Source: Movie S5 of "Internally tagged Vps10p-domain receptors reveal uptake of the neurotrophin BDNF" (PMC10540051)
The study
The authors build versions of the Vps10p-domain sorting receptors (Sortilin, SorLA, SorCS1, SorCS2, SorCS3) with a fluorescent tag inside the extracellular/luminal part instead of at an end, and test where the receptors go and what they do in cells.

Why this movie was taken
It belongs to a set in which each tagged receptor is filmed live together with the early endosome marker Rab5. Here a human HEK293 cell is transfected with SorCS3-tdTomato (magenta) and GFP-Rab5 (green); overlap in the merge appears white. Live confocal imaging at 37 °C. After a title card there are four panels: GFP-Rab5 alone in grey (top left), SorCS3-tdTomato alone in grey (top right), merge with a boxed area (bottom left), and what appears to be the enlarged box (bottom right). Scale bar 10 µm. Recorded at 2.16 frames per s, shown at 2 per s; the card says 1 movie s is 1.08 s, which does not quite match. No running clock is seen in the supplied frames.

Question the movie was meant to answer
Where are the SorCS3 and Rab5 signals in the living cell, and how do they behave over time relative to each other?

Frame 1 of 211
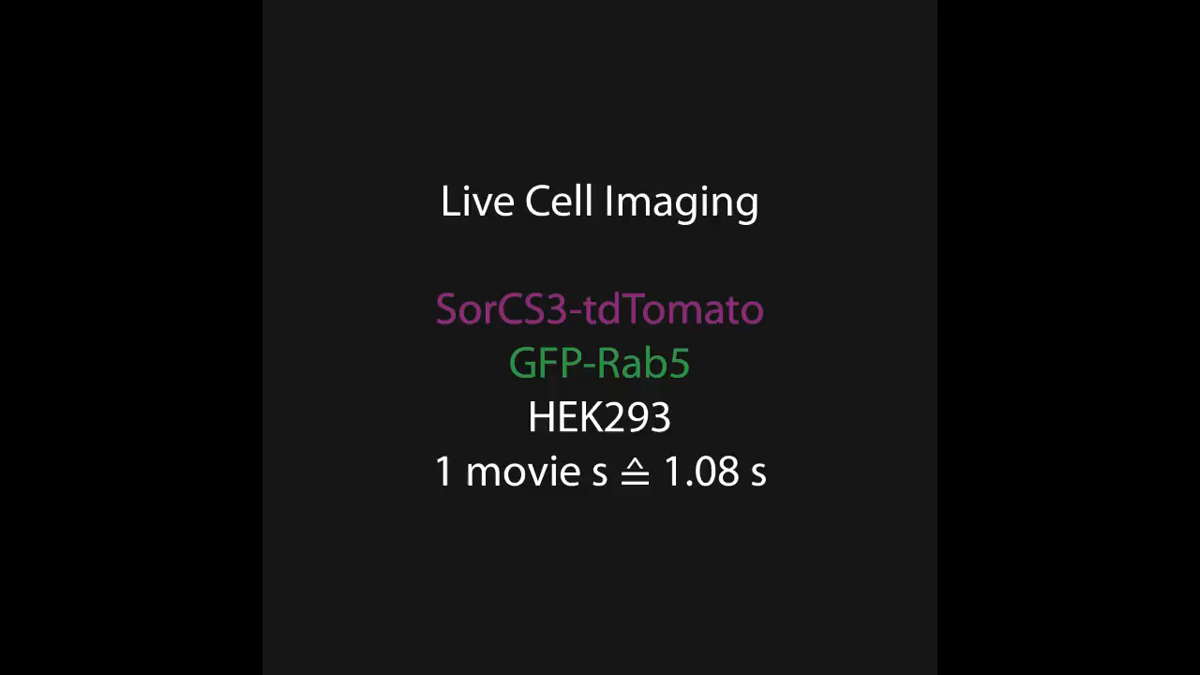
The system is the route by which a HEK293 cell makes, displays and takes back a sorting receptor. SorCS3 is a single-pass membrane protein with a large Vps10p-domain ectodomain and a short cytosolic tail. It is made in the ER, passes through the Golgi, and can reach the plasma membrane, where endocytosis may return it to early endosomes. From there receptors are generally recycled, sent back to the Golgi or degraded. Rab5 is a small GTPase that, when GTP-bound, sits on the cytosolic face of early endosomes and recruits tethers and lipid kinases that drive their fusion and maturation; its GDP form is extracted into the cytosol.

The tdTomato lies in SorCS3's luminal part, leaving the tail free for sorting adaptors. It and GFP-Rab5 would therefore sit on opposite sides of an endosomal membrane, so overlap would mean a shared compartment, or two too close to resolve, rather than binding. Signals moving together would argue better for shared carriers. A review places SorCS3 mostly at the plasma membrane [PMC9673319], yet in glioblastoma cells it was reported to promote p75NTR internalization toward lysosomes [PMC8989992], so either sparse or substantial overlap is plausible. Both proteins are introduced by transfection, and excess Rab5 can enlarge endosomes.

This frame is only the title card, so the cell's state cannot yet be judged.

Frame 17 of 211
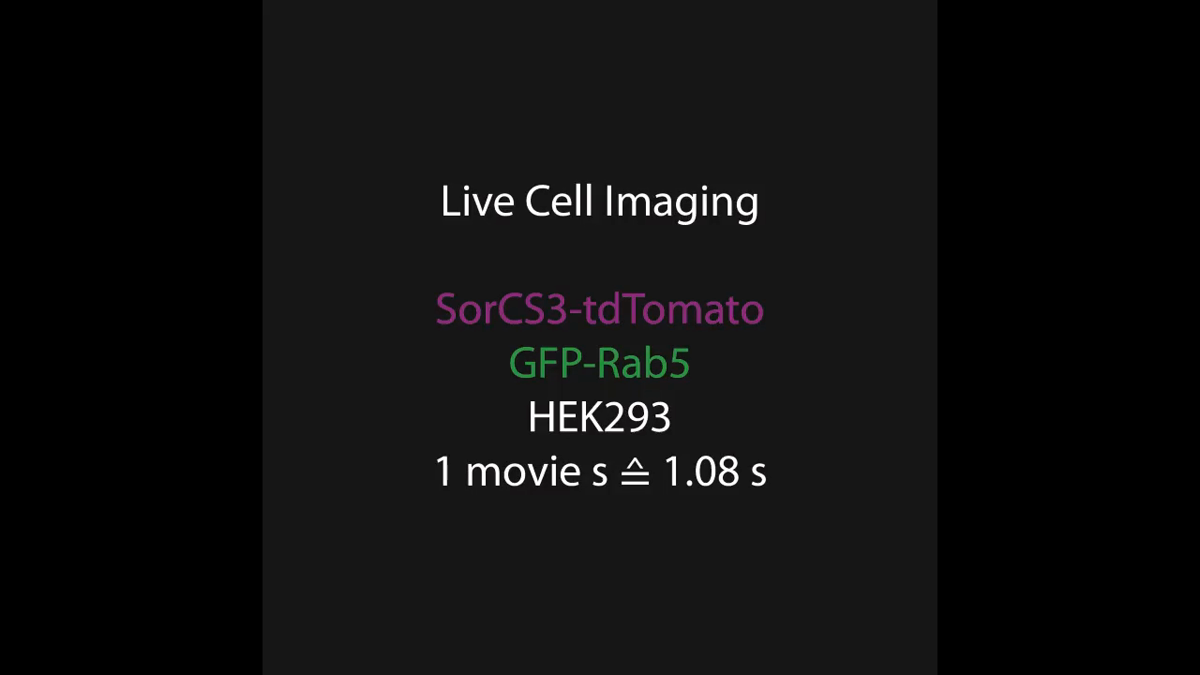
The cell has not yet been shown: the title card is still up, so this interval says nothing about where SorCS3 or Rab5 sit or how they move, and these frames do not count as elapsed time for the cell.

The recording rate does set what can be learned once the cell appears. At the stated 2.16 recordings per second, one recording comes about every 0.46 s, whatever the number of movie frames it is held for. An early endosome pulled along microtubules at 1 µm/s would shift roughly half a micrometre between recordings. Rab5 endosomes in HeLa cells covered their longest passages at 1–2 µm/s, with bursts up to about 8 µm/s [PMC3167862], so a fast carrier could jump micrometres and be confused with a neighbour. SorCS3 and Rab5 on one carrier should then make the same runs and pauses. If the two signals were captured one after the other, which is not stated, a fast shared carrier could look slightly split.

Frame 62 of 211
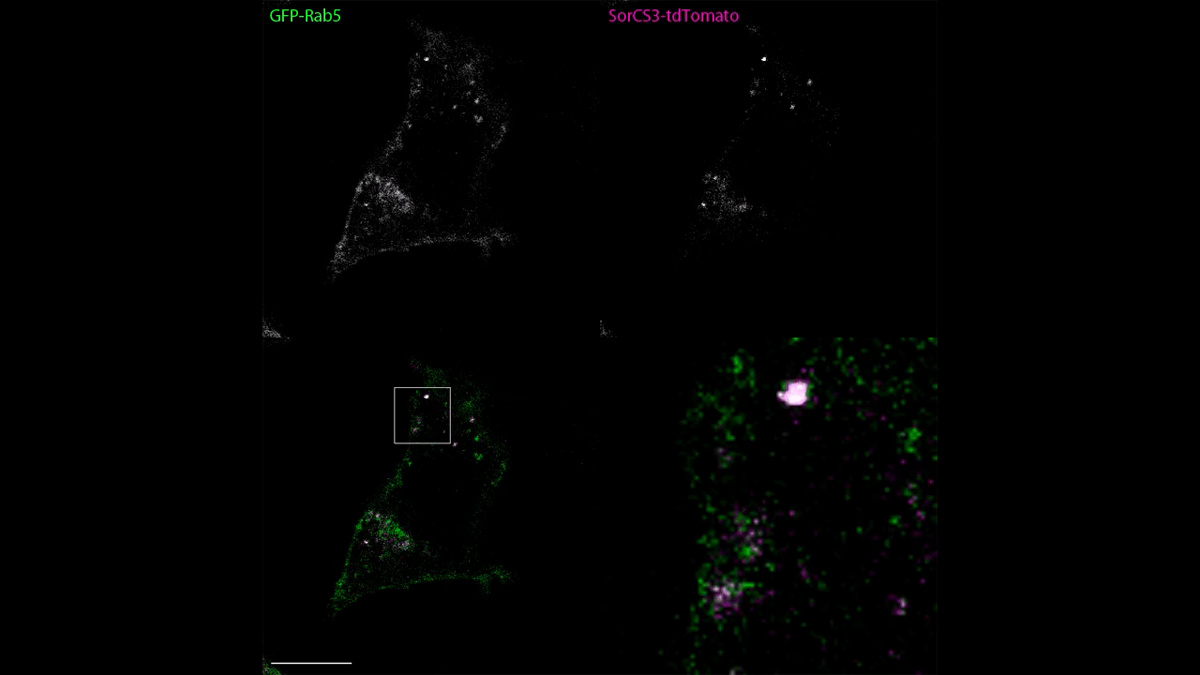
The cell holds much of its visible SorCS3 inside, and part of that pool sits in Rab5-positive compartments. SorCS3 forms a hazy cluster on one side of the dark nucleus, probably Golgi or clustered endosomes, plus scattered puncta. One bright punctum in the box carries both signals, as do a few fainter ones, consistent with early endosomes containing receptor. At roughly half a micrometre they show no obvious swelling from excess Rab5. The sharing is incomplete: other Rab5 puncta beyond the nucleus have little SorCS3, which also argues against simple GFP bleed-through, though the brightest spot could still be autofluorescent.

Rab5 also lines the cell edge, from plasma membrane or peripheral cytosol, whereas SorCS3 there is faint. In this plane and at this display level, that does not support the mainly surface distribution I suggested earlier. Neither the receptor's route into these compartments nor joint movement can be judged from one view.

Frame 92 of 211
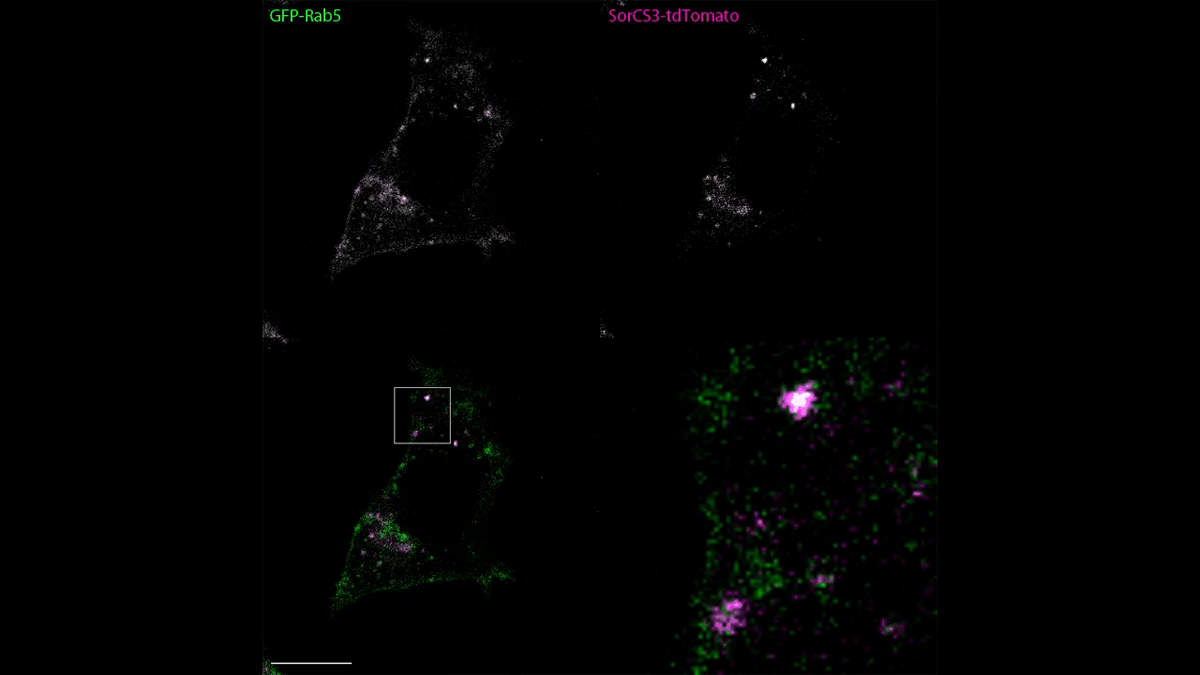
The brightest SorCS3- and Rab5-positive endosome is pausing. Only about 0.9 s of cell time passes here, since each recording is held for many movie frames. The punctum shifts about 0.2 µm and keeps both signals, as does another beside the nucleus. A carrier running at 1 µm/s would have covered nearly a micrometre, so neither is in a sustained run. The interval is too brief to show tethering or to exclude compartments that merely lie together, and near-stationary spots cannot show joint transport. Autofluorescence remains possible for the brightest.

Near the cell edge, SorCS3 occupies two sites about 1.5 µm apart; the one nearer the perinuclear pool becomes more compact while the other fades. Its brightening matches that of the perinuclear pool, because the whole SorCS3 signal is lower in the first recording, so receptor gathering is not shown. Rab5 there rises and falls back, probably through focus or small movements. Meanwhile Rab5 puncta beyond the nucleus rearrange, and a shared punctum among them is lost from view, perhaps by leaving the plane. The perinuclear SorCS3 cluster persists, so the receptor's overall distribution has not changed.

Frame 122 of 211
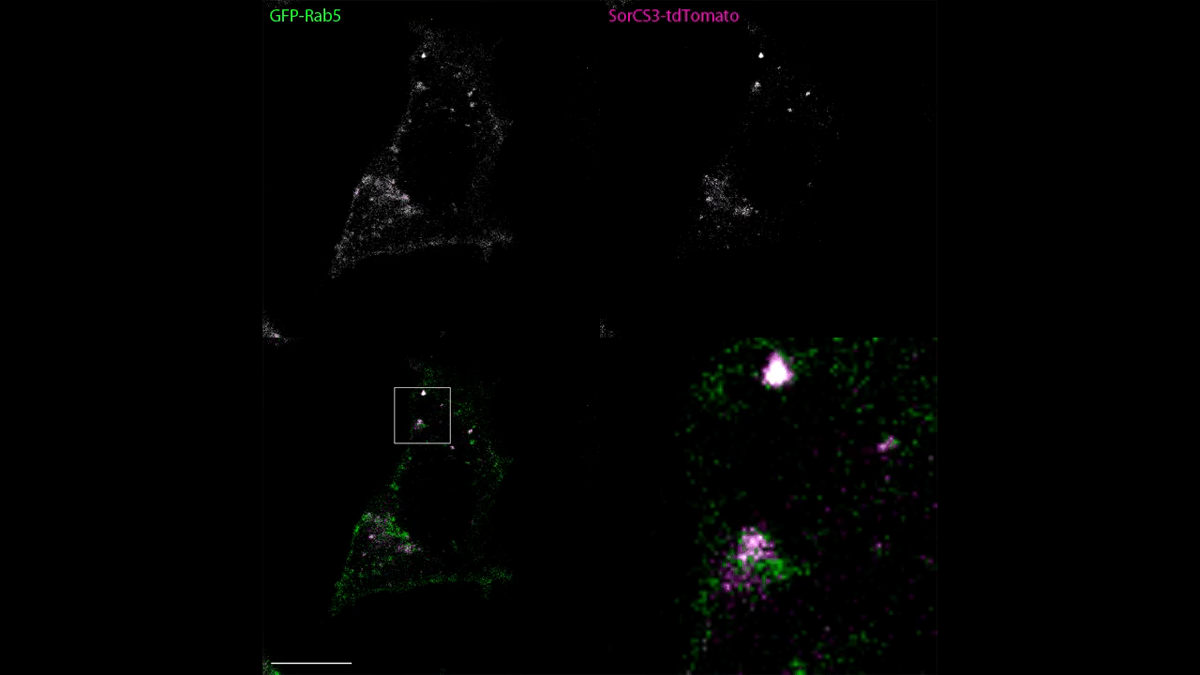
The SorCS3- and Rab5-positive carriers now give the first evidence of moving as units. Over about 0.9 s the brightest punctum shifts about 0.8 µm away from the nucleus, most of it (0.6 µm) between two successive recordings, with both signals keeping together. That step, about 1.4 µm/s, is fast enough for a motor-driven step along a microtubule, although a single step cannot prove it. The punctum beside the nucleus moves about 0.7 µm in a different direction, so cell drift cannot explain both. Two membrane proteins on one endosome would behave this way, although an autofluorescent body would also move in both channels.

Near the cell edge, SorCS3 first forms two patches, then mainly one compact patch with a diffuse tail, overlapping Rab5. Endosomes may be clustering or fusing there, as Rab5 can promote, but focus change or regrouping could look the same. Another shared punctum appears and brightens beyond the nucleus, while the perinuclear receptor pool stays put.

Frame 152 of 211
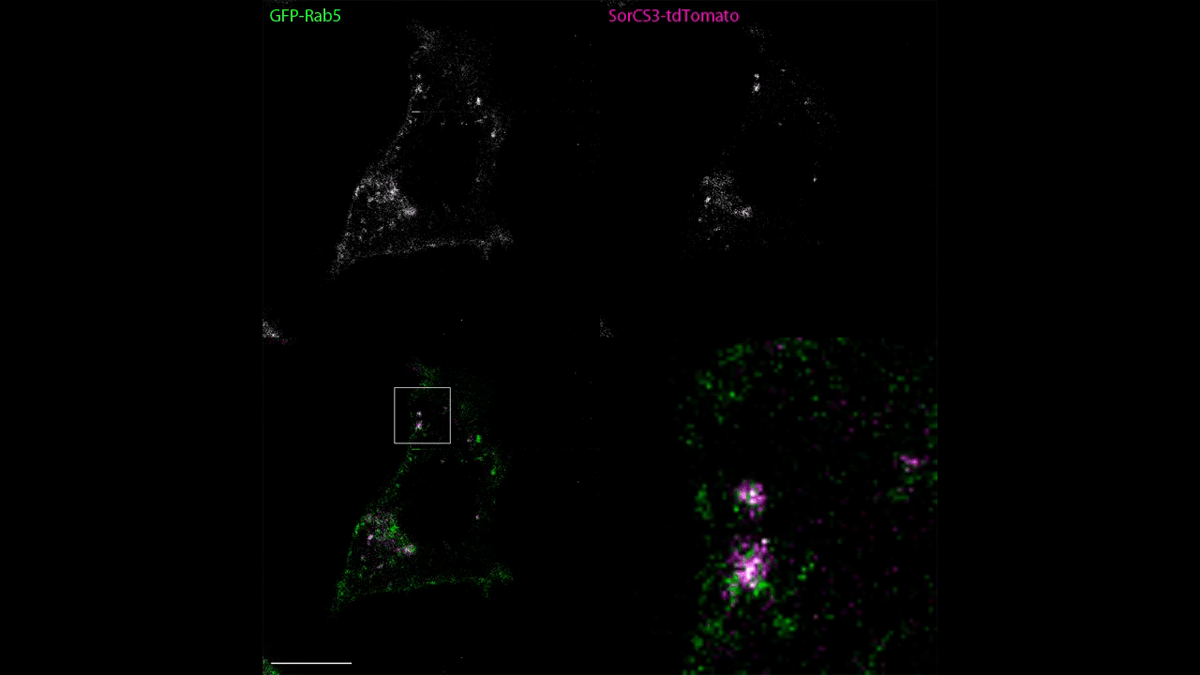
The cell now appears to run one SorCS3-positive endosome rapidly inward. The former brightest punctum, if it is the same object throughout, travels about 2.6 µm in only about 0.9 s toward the SorCS3 and Rab5 patch on its path to the nucleus, in two nearly equal steps. No other compact punctum lies closer to continue its path, and cell drift is only about 0.2 µm. The speed, about 2.8 µm/s, is too great for diffusion of an organelle this size and suits a burst of microtubule motor transport: HeLa Rab5 endosomes covered 3 µm passages at up to 6 µm/s, with dynein driving most long inward moves [PMC3167862]. Dynein is therefore likely, though not seen. SorCS3 and Rab5 stay superimposed at each position during the run, which is stronger evidence for one shared carrier.

The carrier dims as it sets off, SorCS3 by about 40% and Rab5 by about 60%. Leaving focus is the simplest cause; partial Rab5 release is a guess, and the unequal change weakens the autofluorescence explanation. Carrier and patch end close but separate, so fusion is not shown.

Beyond the nucleus, a bright Rab5 punctum has little SorCS3, while a SorCS3 punctum at the nuclear edge has only faint Rab5: the overlap remains selective.

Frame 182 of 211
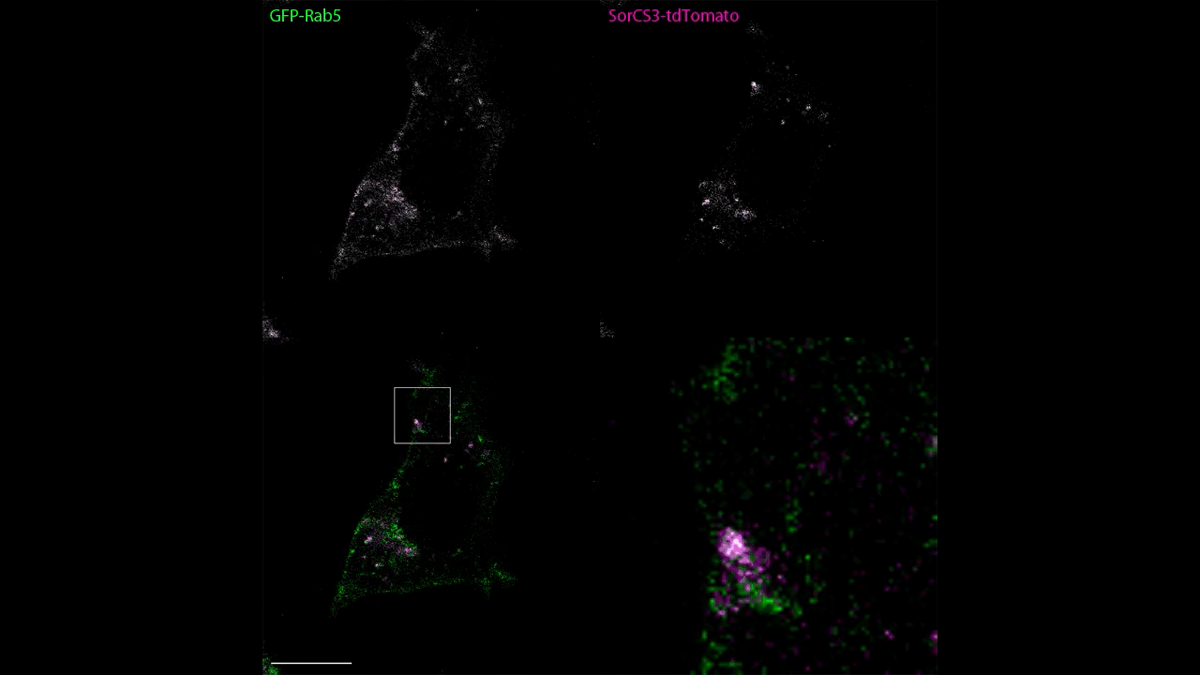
The SorCS3 endosome in the box seems to move back and forth, so its inward run was not steady. If it is one object throughout, it backs away from the patch by about 0.6 µm between two recordings, near 1.3 µm/s, then returns about 1.7 µm by the next, near 3.7 µm/s, and ends against the patch. Such a reversal within a second suits an endosome pulled alternately by kinesin and dynein, although the motors are not seen.

The return is the less certain link: the final compact spot lies only about 0.4 µm from where the patch was, so the patch condensing at one end could look similar. The box's total SorCS3 stays nearly level, which argues against the carrier simply leaving the plane. Both signals stay with the compact spot. As it backs away, SorCS3 recovers by about a third but Rab5 hardly does; both are stronger at the end. Focus may contribute, and temporary partial Rab5 loss remains possible.

The patch weakens while the carrier is away. At the end the compact spot is distinct from a diffuse SorCS3 tail, with Rab5 concentrated at the tail's far end, so contact or clustering is suggested rather than completed fusion. Elsewhere, the bright Rab5 punctum beyond the nucleus fades while SorCS3 puncta nearby become clearer, and the perinuclear SorCS3 pool persists.

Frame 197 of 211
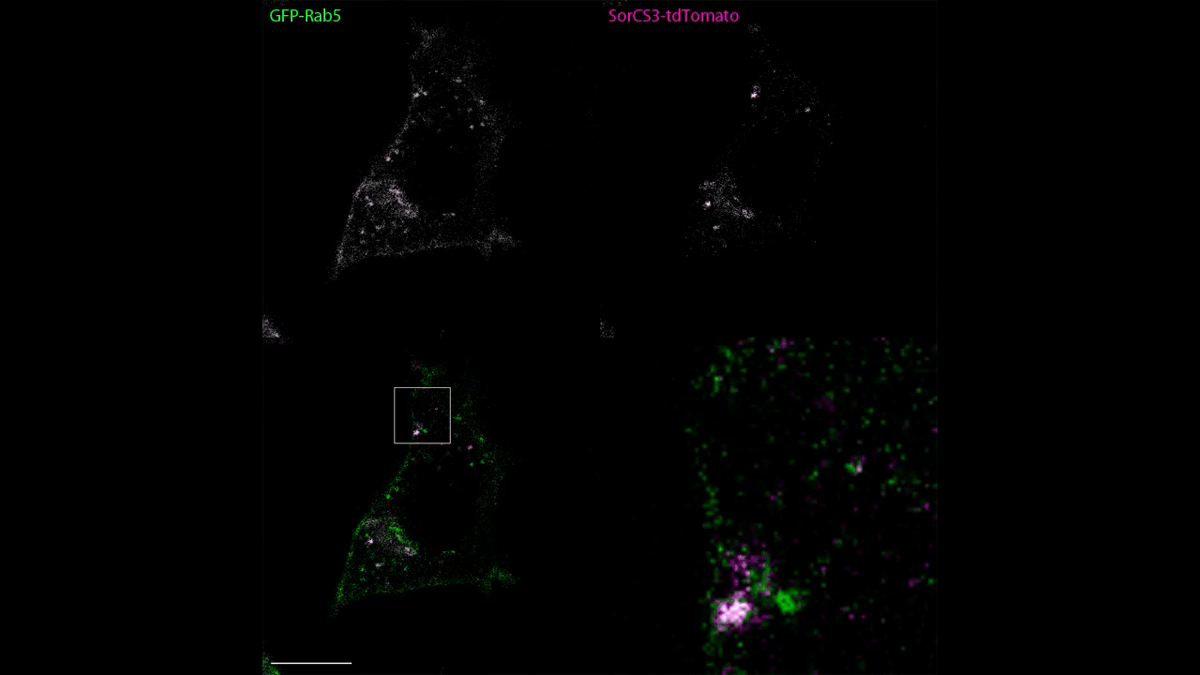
The SorCS3 endosome may pass the patch it met, or receptor may now be concentrated at the patch's other end. In one recording interval, about 0.46 s, the compact spot is found roughly 1.4 µm further along the cell edge toward the nucleus and carries both signals. If it is the same carrier it moved at about 2.9 µm/s, similar to its earlier run, and the contact was brief. But SorCS3 was already present about 0.3 µm from the new position, and a weaker SorCS3 spot remains near the old one, so the two ends of the patch could have exchanged brightness without any carrier crossing. Total SorCS3 in the area is almost unchanged, which fits either reading.

About 1 µm away, the Rab5 from the far end of the patch gathers into a compact spot with almost no SorCS3. Two neighbouring Rab5 compartments therefore hold very different amounts of receptor, which argues against complete content mixing and shows that Rab5 does not guarantee SorCS3.

Beyond the nucleus, some SorCS3 puncta disappear from view while Rab5 puncta with little receptor stand out, possibly through focus changes. The perinuclear SorCS3 pool persists.

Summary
SorCS3 is made in the ER, passes through the Golgi and can reach the surface; endocytosis can deliver such receptors to early endosomes, where Rab5 drives tethering and fusion. The cell is seen in only ten recordings, each held for 15 movie frames, spanning about 4.2 s at the stated rate (frame 62 is 0 s; the title card would make speeds about 15% lower). It holds a hazy SorCS3 pool beside the nucleus, scattered puncta and almost no visible receptor at its edge. A few puncta also carry Rab5. The brightest is nearly still until 0.9 s, then shifts 0.8 µm by 1.9 s with both signals together. By 2.8 s, if it is the same object, it has run 2.6 µm toward a SorCS3 and Rab5 patch at about 2.8 µm/s. It then backs away by 0.6 µm and appears to return to the patch by 3.7 s. At 4.2 s it may have passed the patch, or receptor may have become concentrated at the patch's other end. Motor-driven transport with pauses and a reversal is probable, but motors are not seen. Fusion is not shown, and the perinuclear pool persists throughout.

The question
The movie answers this partly. SorCS3 lies in a perinuclear pool and in puncta, only some of which are Rab5-positive; Rab5 also occupies the cell edge and puncta with little receptor. Frames 62, 122 and 197 show shared puncta, and frames 152 and 197 show Rab5 structures nearly free of SorCS3. About a third of the bright SorCS3 area coincides with bright Rab5, against about 4% when one signal is displaced by 1.5 µm. In companion movies of COS7 cells, SorLA overlaps Rab5 more and SorCS1b hardly at all. The two signals stay superimposed on the brightest punctum up to frame 122 and probably through its fast run to frame 152 and reversal by frame 169, which supports a shared carrier; its identity after that is uncertain. Overlap is therefore real but selective. One cell, one plane and about 4 s prevent a general estimate, and the receptor's route into endosomes is not shown.

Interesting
1. Neighbouring compartments about 1 µm apart differ strongly in SorCS3 although both carry Rab5 (frame 197). Early endosomes may touch without mixing contents, or receptor may be sorted out of one. I am confident of the difference, but not of its cause. Longer 3D imaging, with EEA1 and Rab4 or Rab11 markers, would help.

2. The shared carrier seems to reverse direction between 2.8 and 3.7 s, within a second of a fast inward run. Opposing kinesin and dynein could do this, with moderate confidence for the run and low for the return, because the carrier jumps more than a micrometre between recordings. Faster simultaneous two-channel imaging, with nocodazole or dynein inhibition, would test it.

3. The perinuclear SorCS3 pool outlasts the puncta's rearrangements over these few seconds and only partly overlaps Rab5. It could be newly made receptor in the Golgi or recycled receptor; 4 s is too short to tell a stable store from one that turns over. Golgi and recycling markers, cycloheximide and antibody uptake would separate these. Surface labelling would show whether the faint edge signal hides a substantial surface pool.

